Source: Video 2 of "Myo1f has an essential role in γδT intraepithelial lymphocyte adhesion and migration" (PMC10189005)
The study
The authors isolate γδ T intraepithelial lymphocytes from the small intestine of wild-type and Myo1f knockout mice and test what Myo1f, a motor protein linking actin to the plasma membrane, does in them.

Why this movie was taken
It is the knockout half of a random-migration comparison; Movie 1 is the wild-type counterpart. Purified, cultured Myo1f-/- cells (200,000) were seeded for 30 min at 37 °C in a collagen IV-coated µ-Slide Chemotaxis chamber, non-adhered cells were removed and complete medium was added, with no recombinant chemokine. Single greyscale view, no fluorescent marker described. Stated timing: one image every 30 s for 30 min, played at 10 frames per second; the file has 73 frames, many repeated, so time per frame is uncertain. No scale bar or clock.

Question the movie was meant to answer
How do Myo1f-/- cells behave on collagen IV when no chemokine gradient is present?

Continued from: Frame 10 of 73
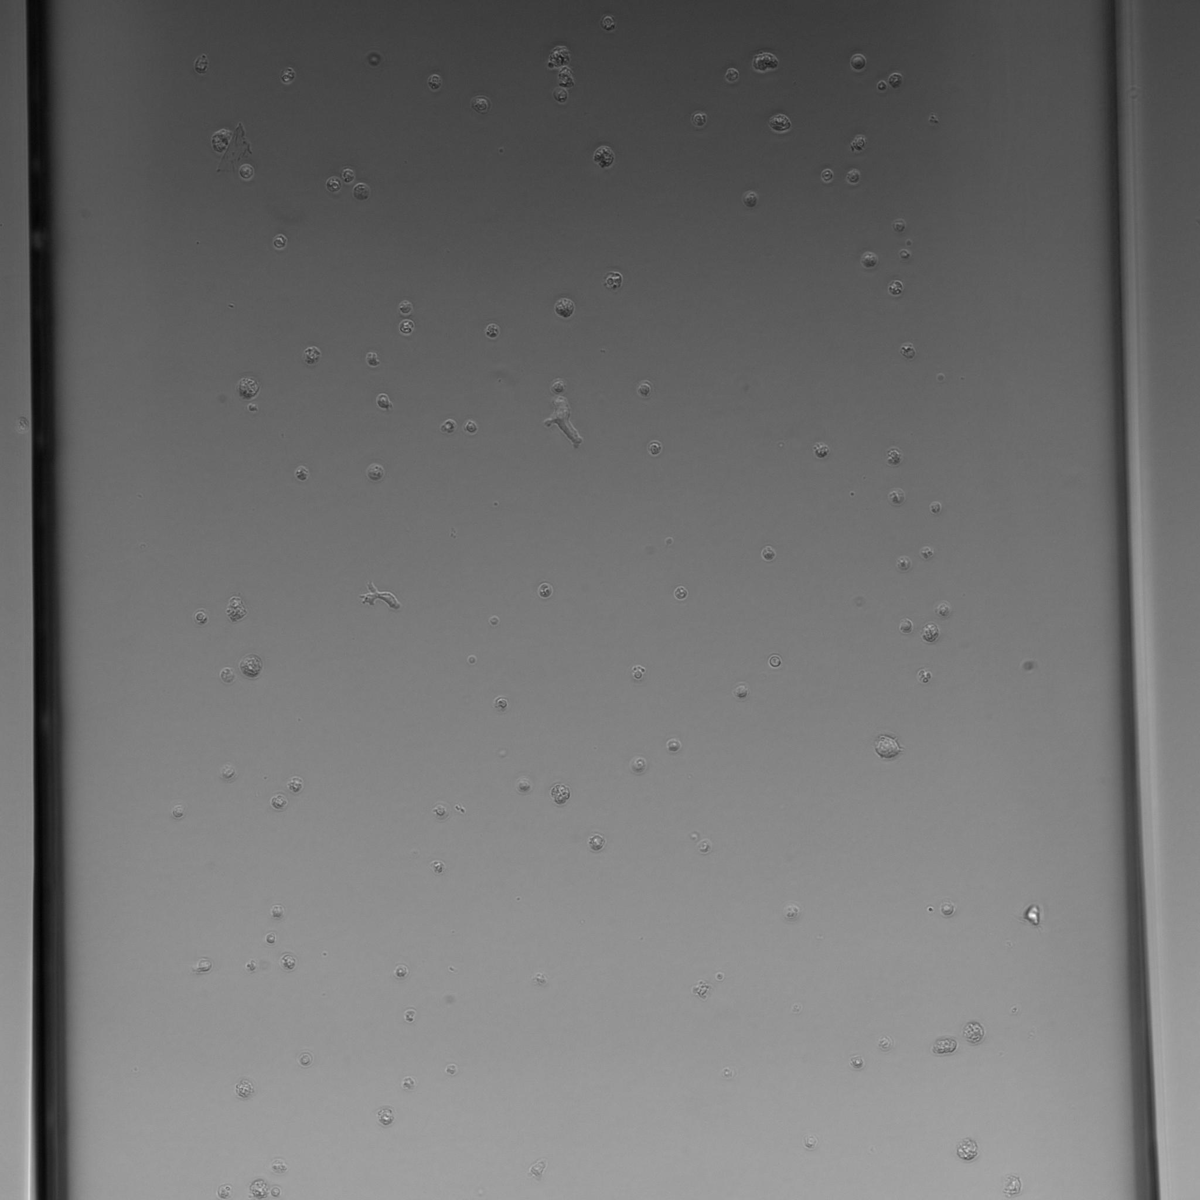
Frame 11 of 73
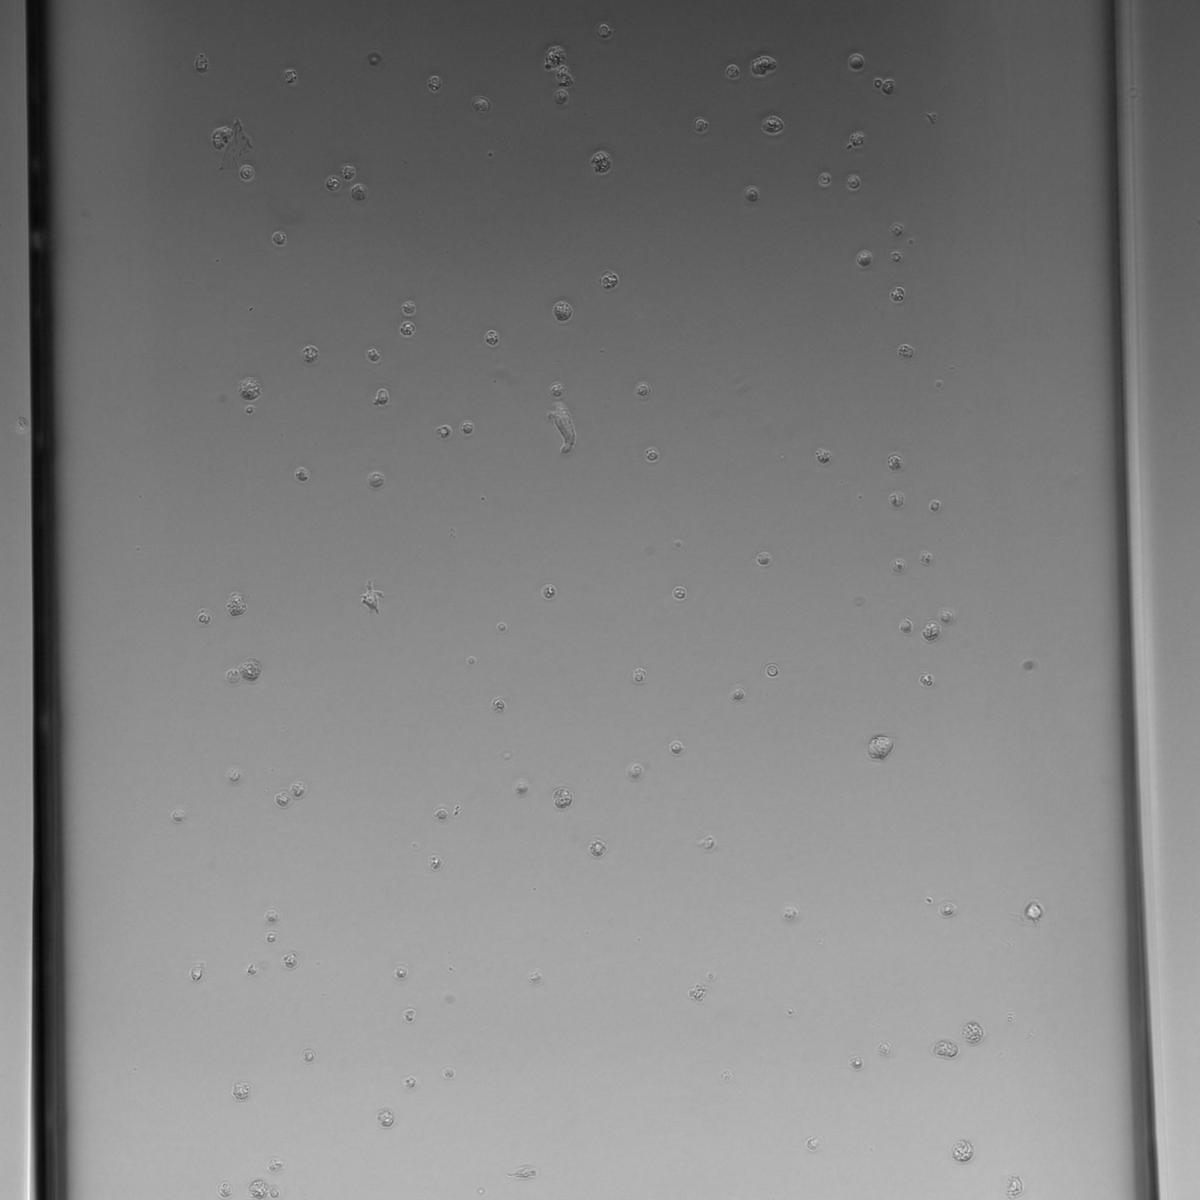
The active cells now mostly pull themselves together around existing attachments. The multi-armed cell draws in its stretched body and becomes a compact star at the site of its branched processes. That supports those processes as the firmer hold, with actomyosin contraction reeling in the freer end, though they could equally be a front that the rear has finally followed, so my reading of them as unreleased adhesions is not settled. The central cell merges its side process and long arm into one curved body ending in a narrow tip, pointing away from its round neighbour, so one axis has won, yet the cell gains little ground.

The refractile cell near the chamber wall rounds further without re-spreading, leaving stress or early death open. New shape changes also appear: a cell at the edge of the field flattens into a thin, pointed form, and an oval cell beside the other wall narrows and turns. Most round cells still take short, mixed steps, sometimes touching neighbours, without polarising.

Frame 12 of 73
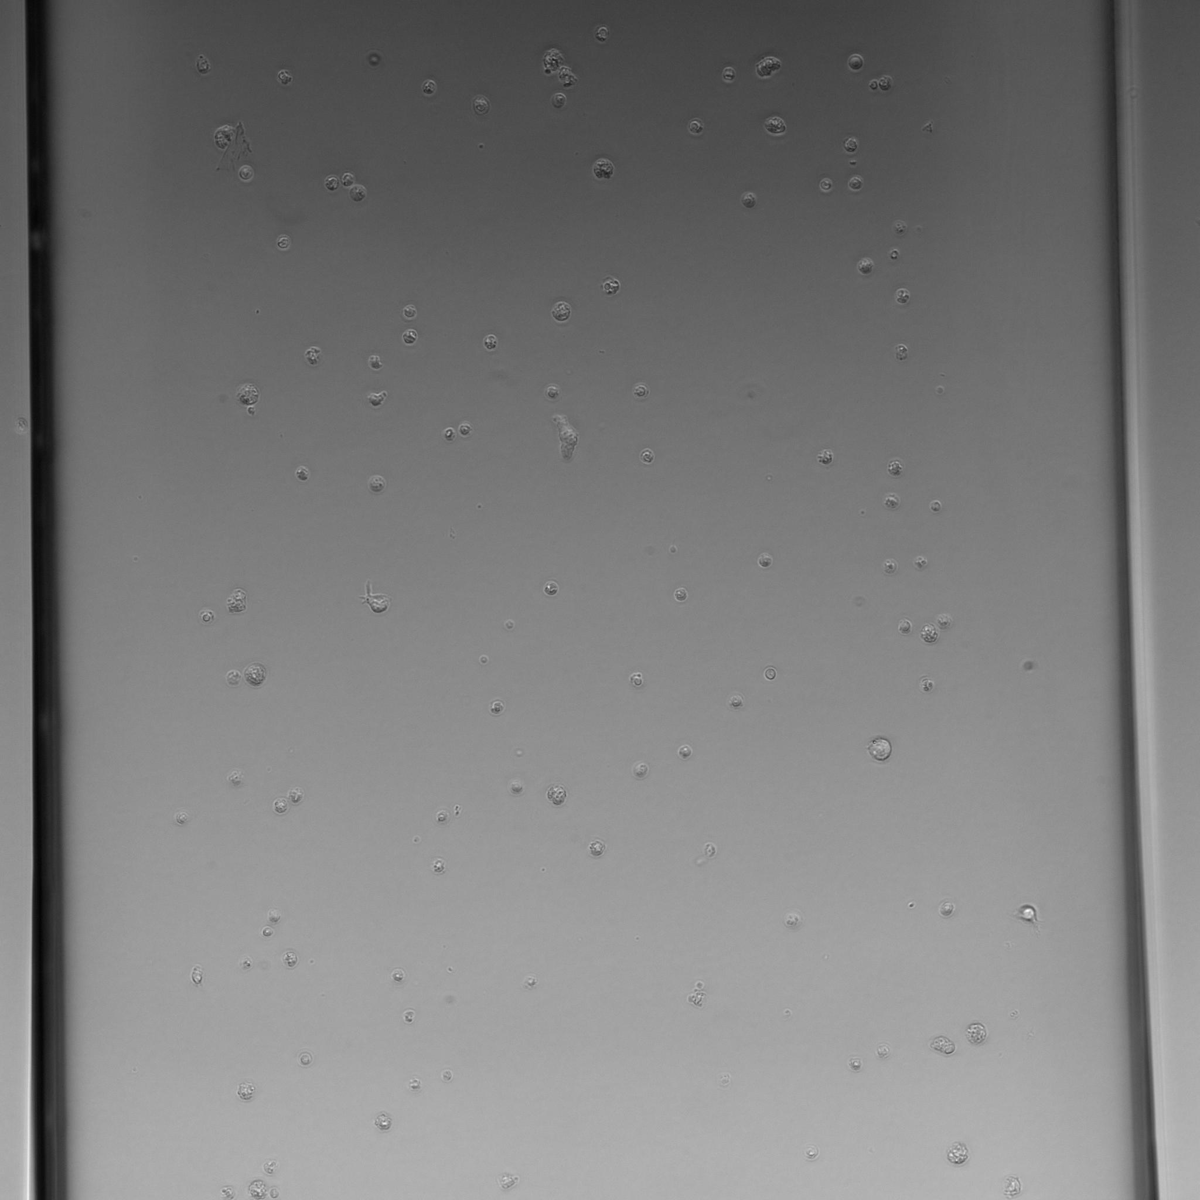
The multi-armed cell now weakens the idea that its branches lead migration. Its body leaves the compact star, swells into a smooth bulb on the side away from the thin processes, and those stay near the same place. The processes probably act as a tether, with the body repeatedly pushed out and reeled back, so the cell spends effort without travelling.

The central cell does better. Its body shifts toward the end facing away from its round neighbour, which broadens, while a thin portion trails behind. The cell body is catching up with the new front, gaining about a third of its length, so the reversal begun earlier is becoming real travel.

Elsewhere polarity remains short-lived. The thin cell at the field edge rounds up, the oval cell by the wall becomes spindle-shaped, and the cell that earlier formed a rod pushes out a new short arm. The refractile cell by the opposite wall puts out a small process, making death less likely though still possible. Most cells stay round, and in this step nearly nine in ten shift the same way along the channel, as expected of weakly held cells carried by fluid.

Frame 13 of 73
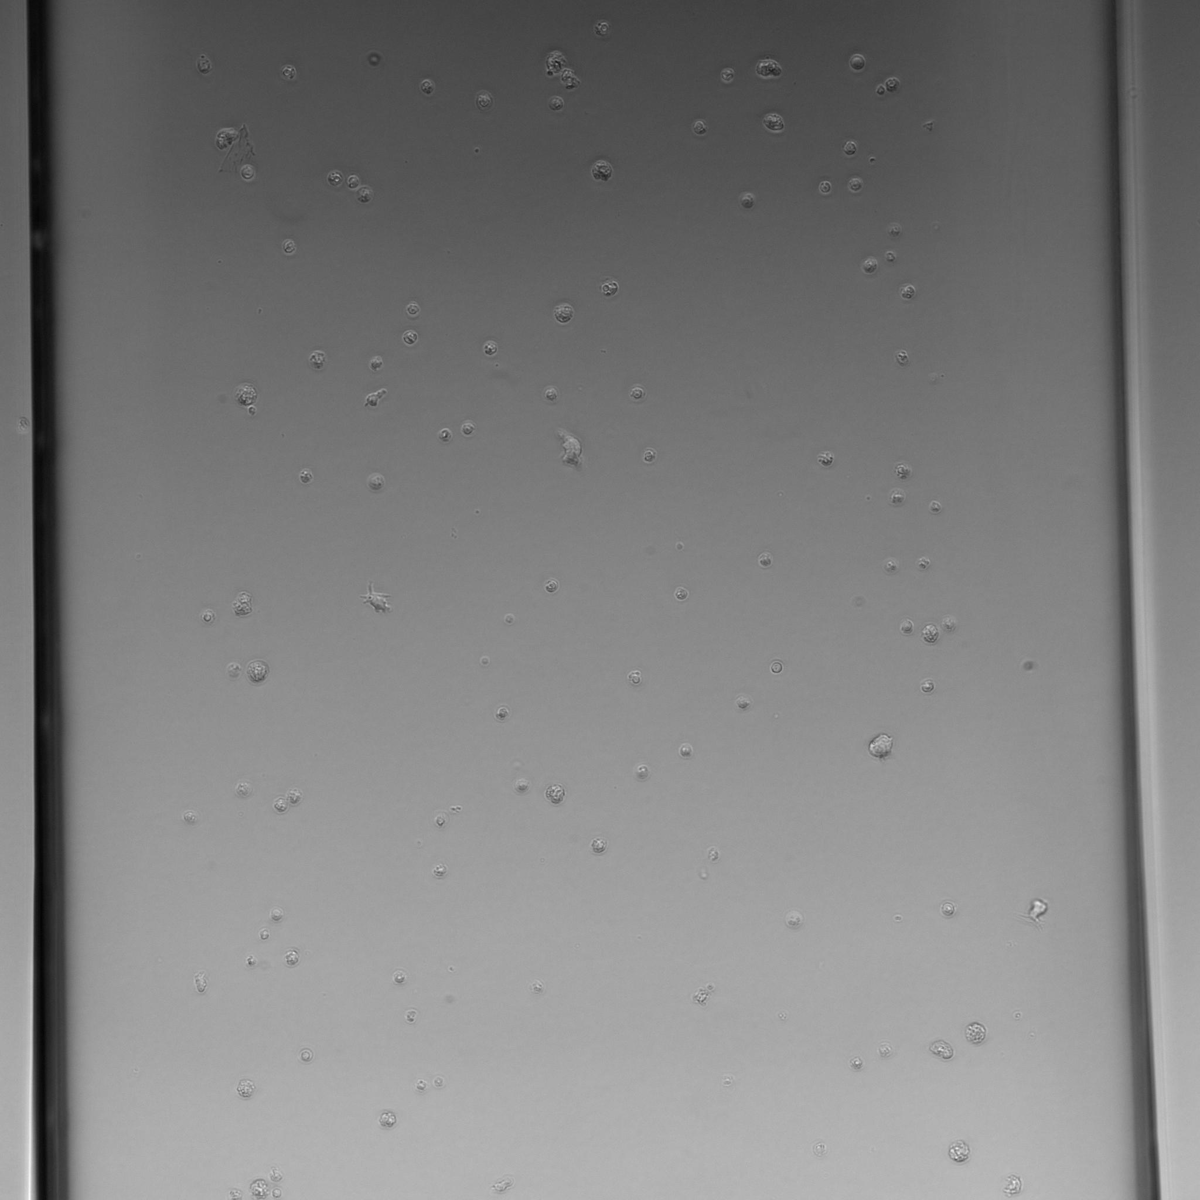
The active cells now resolve some of their stalled extensions, and the central cell makes a modest gain. Its trailing portion shortens to a small hook while the body broadens and shifts further from its round neighbour, so the rear is probably being pulled in behind the chosen front.

The multi-armed cell loses its smooth bulb and puts out several short points from that side, while its thin processes hold the same place. Actin protrusion or new matrix contacts probably replace the bulging, with the tether still unreleased.

The refractile cell near the chamber wall flattens again into an irregular body with a side process, making early death less likely and favouring unstable grip on collagen IV. The former rod-shaped cell draws out its new arm to about a body length, with a small point at the other end, so its polarity is also renewed. Tiny particles that pass close to small round cells drift on independently, so they are probably debris, not shed tail tips.

Most cells stay round and take small, mixed steps, with some sharing a direction, so weak drift is still possible.

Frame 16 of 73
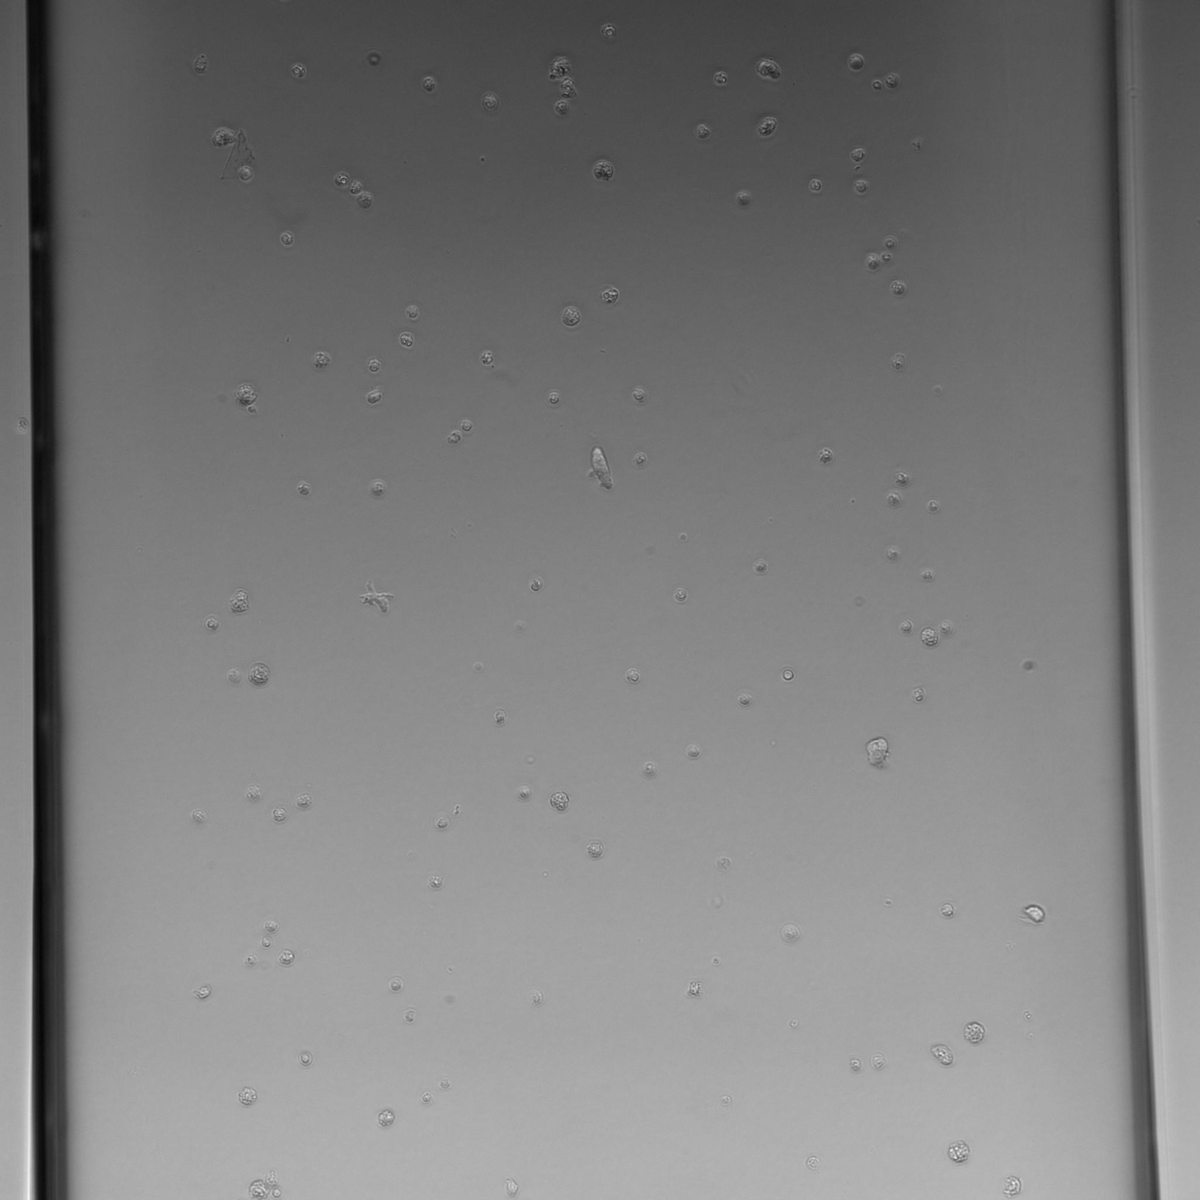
The central cell keeps the heading it took after leaving its round neighbour, although its outline is remade at every frame. It first branches into a Y, as if rival protrusions were competing, then resolves into a smooth spindle with a narrow end. It moves about half a body length further from the neighbour it left, veering toward another round cell at its side. Actin assembly probably shifts among several arms while contraction clears the losers, yet the sum still carries the cell one way, so unstable shape does not mean poor directional persistence.

The multi-armed cell stretches, hooks its body away from its thin processes, then draws back toward a branched shape at the same spot, further supporting a tether. The refractile cell near the chamber wall pushes out a flat process, draws it in and becomes a smooth oval again, another failed spread.

Brief polarity collapses elsewhere: the spindle by the opposite wall turns, then rounds up, and the former rod-shaped cell stretches into a dumbbell before becoming compact. Most round cells still take short, mixed steps.

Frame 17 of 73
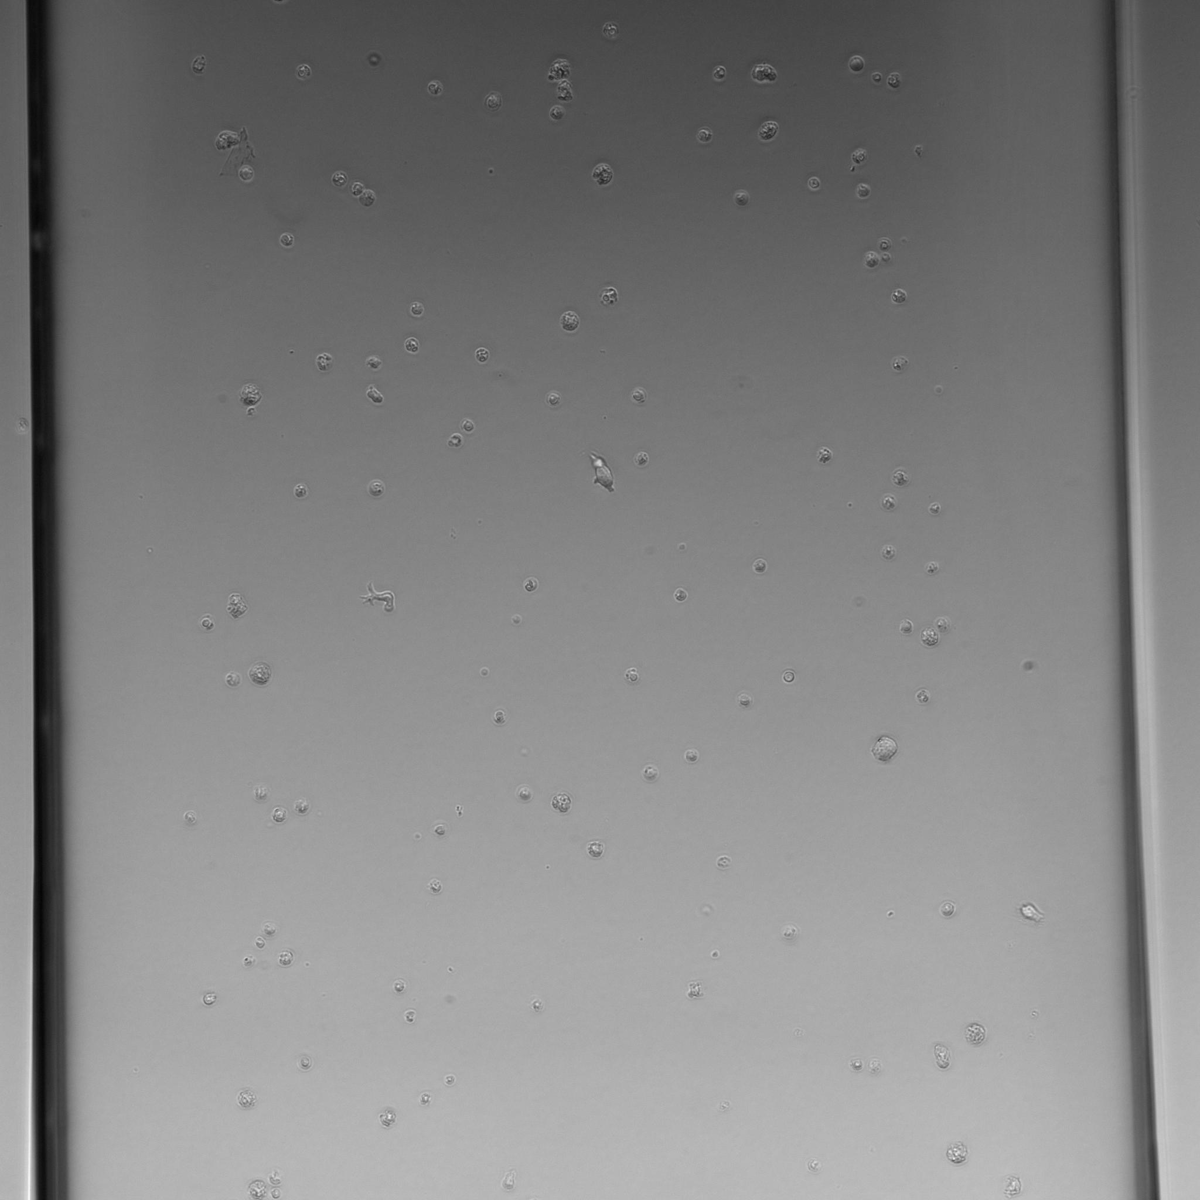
The adherent cells again change shape faster than they travel. The central cell loses its smooth spindle: its broad end narrows, its outline turns angular, and it keeps a tail and a side process while edging only slightly along its heading. Contraction is probably thinning the body while several contacts hold.

The multi-armed cell pushes its body into a hooked bulb again, while its thin processes stay put. This repeat of the stretch-and-recoil cycle fits a body extending against an unreleased tether. The refractile cell near the chamber wall loses its smooth oval shape and becomes irregular and pointed, so its last contraction was also reversible and death looks less likely.

Large cells differ: one with a clear, bulging margin becomes round and granular, probably retracting a protrusion or bleb, while another lengthens. Most others remain round and take short, mixed steps.

